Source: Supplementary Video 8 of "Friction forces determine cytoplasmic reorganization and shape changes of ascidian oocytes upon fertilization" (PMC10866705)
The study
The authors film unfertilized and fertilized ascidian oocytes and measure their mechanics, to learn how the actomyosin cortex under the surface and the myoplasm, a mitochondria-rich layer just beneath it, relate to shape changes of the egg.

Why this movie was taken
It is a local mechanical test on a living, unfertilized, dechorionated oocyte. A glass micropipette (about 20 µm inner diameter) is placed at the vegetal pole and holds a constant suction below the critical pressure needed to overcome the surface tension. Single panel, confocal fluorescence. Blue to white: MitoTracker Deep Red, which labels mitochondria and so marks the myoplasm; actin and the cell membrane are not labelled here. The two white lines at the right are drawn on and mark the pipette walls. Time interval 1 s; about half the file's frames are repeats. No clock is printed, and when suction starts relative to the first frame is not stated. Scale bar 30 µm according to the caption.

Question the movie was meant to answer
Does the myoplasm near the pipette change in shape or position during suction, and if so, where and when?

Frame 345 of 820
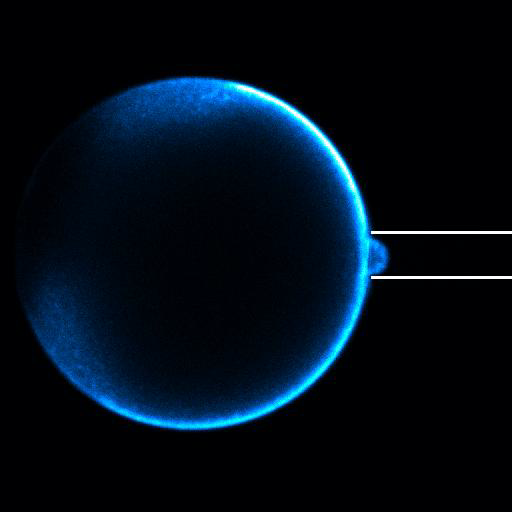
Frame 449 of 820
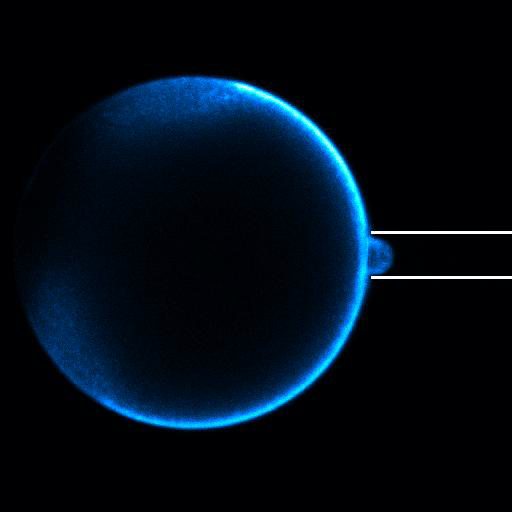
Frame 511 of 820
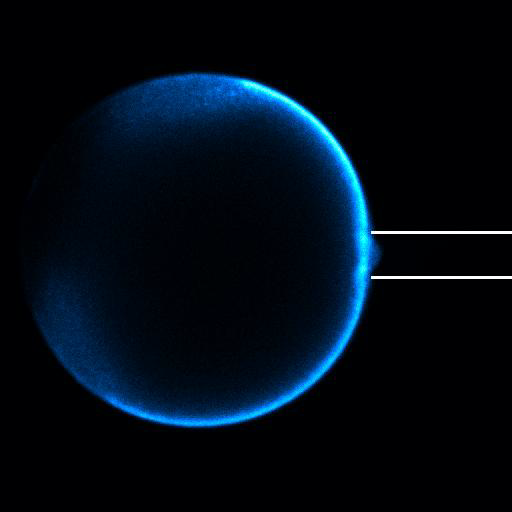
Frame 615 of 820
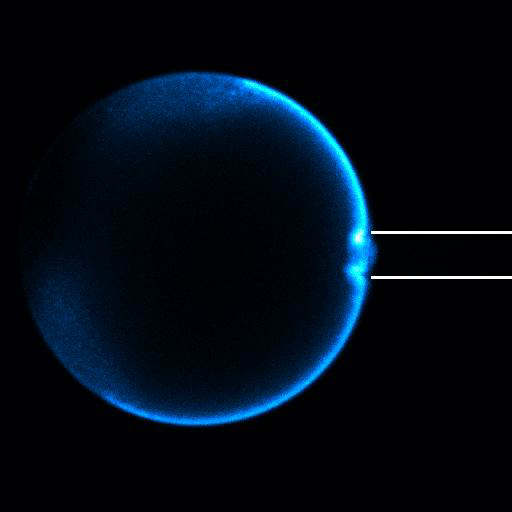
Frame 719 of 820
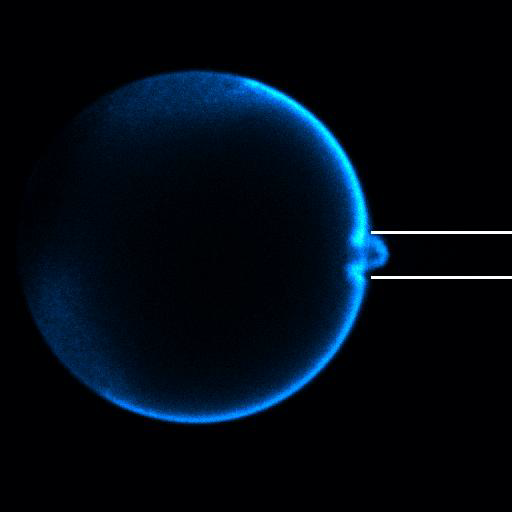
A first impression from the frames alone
The vegetal pole pulls itself out of the pipette while the surrounding surface flattens and converges on the mouth. Frames: after more than 200 s of inward creep, the cap reverses near frame 463 and shortens from about 10 to about 1 µm by frame 561. During this the egg moves about 2 µm toward the pipette, the surface beside the mouth flattens by up to about 2 µm, and the neighbouring myoplasm texture shifts 1 to 2 µm toward the mouth. Established: the background gives the suction as constant, and in ascidian eggs cortical actomyosin contraction toward the vegetal pole normally follows fertilization. Inference: a plain pressure drop should push surface away from the mouth, so the held pole probably contracts actively, in an egg that has not been fertilized. Actin, myosin and pressure are not visible here.

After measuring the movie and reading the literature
Sucked sea-squirt egg pole pulls back, twice
One unfertilized sea-squirt egg held by gentle suction let its surface creep into the pipette for about seven minutes, then pulled back while the nearby surface flattened and moved toward the mouth, and partly did so again about four minutes later; this looks like active contraction, but suction pressure and motor proteins were not recorded in the movie.

What cannot be settled comes first: this file has no pressure log, no actin, no myosin and no inhibitor, and it is the only pipette movie. All counts are one egg and two retractions.

The event is real. After suction starts near frame 31 the vegetal cap jumps in, then creeps to 10.1 µm by frame 461-463. It then retreats to 1.9 µm by frame 561, at every threshold tried. The surface 12-30° from the mouth flattens by 1.2 µm against a prior scatter of 0.10 µm, while the 50-70° sector stays within 0.1 µm. Texture converges on the mouth by 3.4 µm summed over both sides at 30°, against 1.5 µm in the previous 420 frames. The egg moves 2.6-3.0 µm toward the pipette in three tracked regions away from the mouth.

Two points correct the first reading. Matching the paper's 8 and 12 min panels gives about one second per file frame, so creep lasted about seven minutes. And the event recurs: the cap re-extends to 9.2 µm at frame 705, then partly retreats, with more flattening and convergence. Convergence also continues in between, so it marks a lasting switch.

Is it active? Suction onset drew the egg toward the pipette; losing suction should let it back, yet it moved further in, both times. Onset gave a fast jump; the reversal gives none. Flattening spreads far beyond the mouth. I infer delayed contraction of the vegetal cortex, about 55% likely.

Against this, the tip turns before the flank moves. Neck brightening during the first retraction is matched by loss from the cap, so it shows material returning, not extra compaction; net gain comes only after frame 600. I withdrew my earlier neck figure. Methods give 4-10 min of suction, while this record runs about 13 min after onset, and both reversals come near one pipette radius, where an operator might back off. A slow pressure change stays the main rival, about 30%.

The paper reports inward flow and buckling, but its panels skip the retraction and its actin and myosin plot ends at 4 min. Here buckles first leave baseline at frame 507, after the reversal, not during creep. That refines the timing without refuting the claim that cortical flow buckles the myoplasm. Repeated retraction of a bulge is known from blebs and vegetal contraction from fertilized eggs, so this is a new case of a known kind.

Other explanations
1. Pressure changed by operator or pump (lower near 463, higher near 595, lower near 705): about 30%. For: Methods give 4-10 min of suction, while this record runs about 13 min after onset on the Fig. 5f clock; both reversals come near 10 µm, one pipette radius, the paper's criterion for critical pressure; tongues retract when pressure is released (Extended Data Fig. 6A); tip turns first; cap material simply returns in the first event. Against: no elastic jump, and egg motion, flattening and convergence have the wrong sign. A slow ramp, or a ramp plus contraction, is not excluded.
2. Pipette drift: about 7%. The drawn lines are fixed and hide it. Fig. 5f brightfield at 0, 8 and 12 min puts the mouth within about 2 µm axially and a few µm sideways (by eye), but shows nothing during the retraction. Pushing should move the egg away; pulling should carry the tip outward.
3. Mitochondria leaving a cap that stays extended, or focus loss: about 5%. The cap edge moves smoothly out and back; texture stays correlated.
4. Tracking or display artefact: about 3%.
As TRIGGER within the main explanation: whole-egg activation by touch, light (signal falls to 49%) or spontaneously. Outside the vegetal cap the fitted circle hardly changes, unlike fertilization, but the animal edge is mostly dark and calcium is not imaged.

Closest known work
NEAREST: PMC10866705 (source, opened): same movie; reports local flow and buckling under suction, vegetal retraction and buckling after fertilization, buckling in ionomycin-treated unfertilized eggs. Left as new: the cap's two reversals, flank flattening with egg motion toward the pipette, and buckles that begin after the first reversal.
PMC4632591 (opened, passages): blebs gain a cortex and retract in 1-2 min, repeatedly, with myosin thought to contract it. Differs: model of spontaneous blebs, no pipette, no flank convergence.
PMC9206115 (opened, passages): a quiescent frog oocyte cortex becomes excitable with Ect2 plus RGA-3/4. Differs: genetic trigger, no suction.
PMC8884010 and PMC3832532 (search openings only, not opened): ascidian myoplasm movement after fertilization; starfish oocyte tension in meiosis.
Ten searches found no retraction of an aspirated egg cap under constant suction; older ascidian contraction-wave papers did not come up.

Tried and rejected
Egg-centred neck brightening (1.1 to 1.9): withdrawn, the ring moves with the egg; the lab-frame version shows no net gain at the mouth during the first retraction once the cap is included. Automated pole-flattening fits on Videos 7 and 10: rejected, centre jumped and baseline was 4 µm off; those movies are used by eye only. Fixed-row edge positions: confounded by egg drift, replaced by circle residuals, whose egg motion was then confirmed by circle-free tracking. One-sided texture shifts: contain rotation, replaced by two-sided differences. Elastic jump at reversal as a sign of pressure loss: none, while the same measure detects suction onset. Early frames are partly saturated at the layer, so early brightness ratios are approximate.

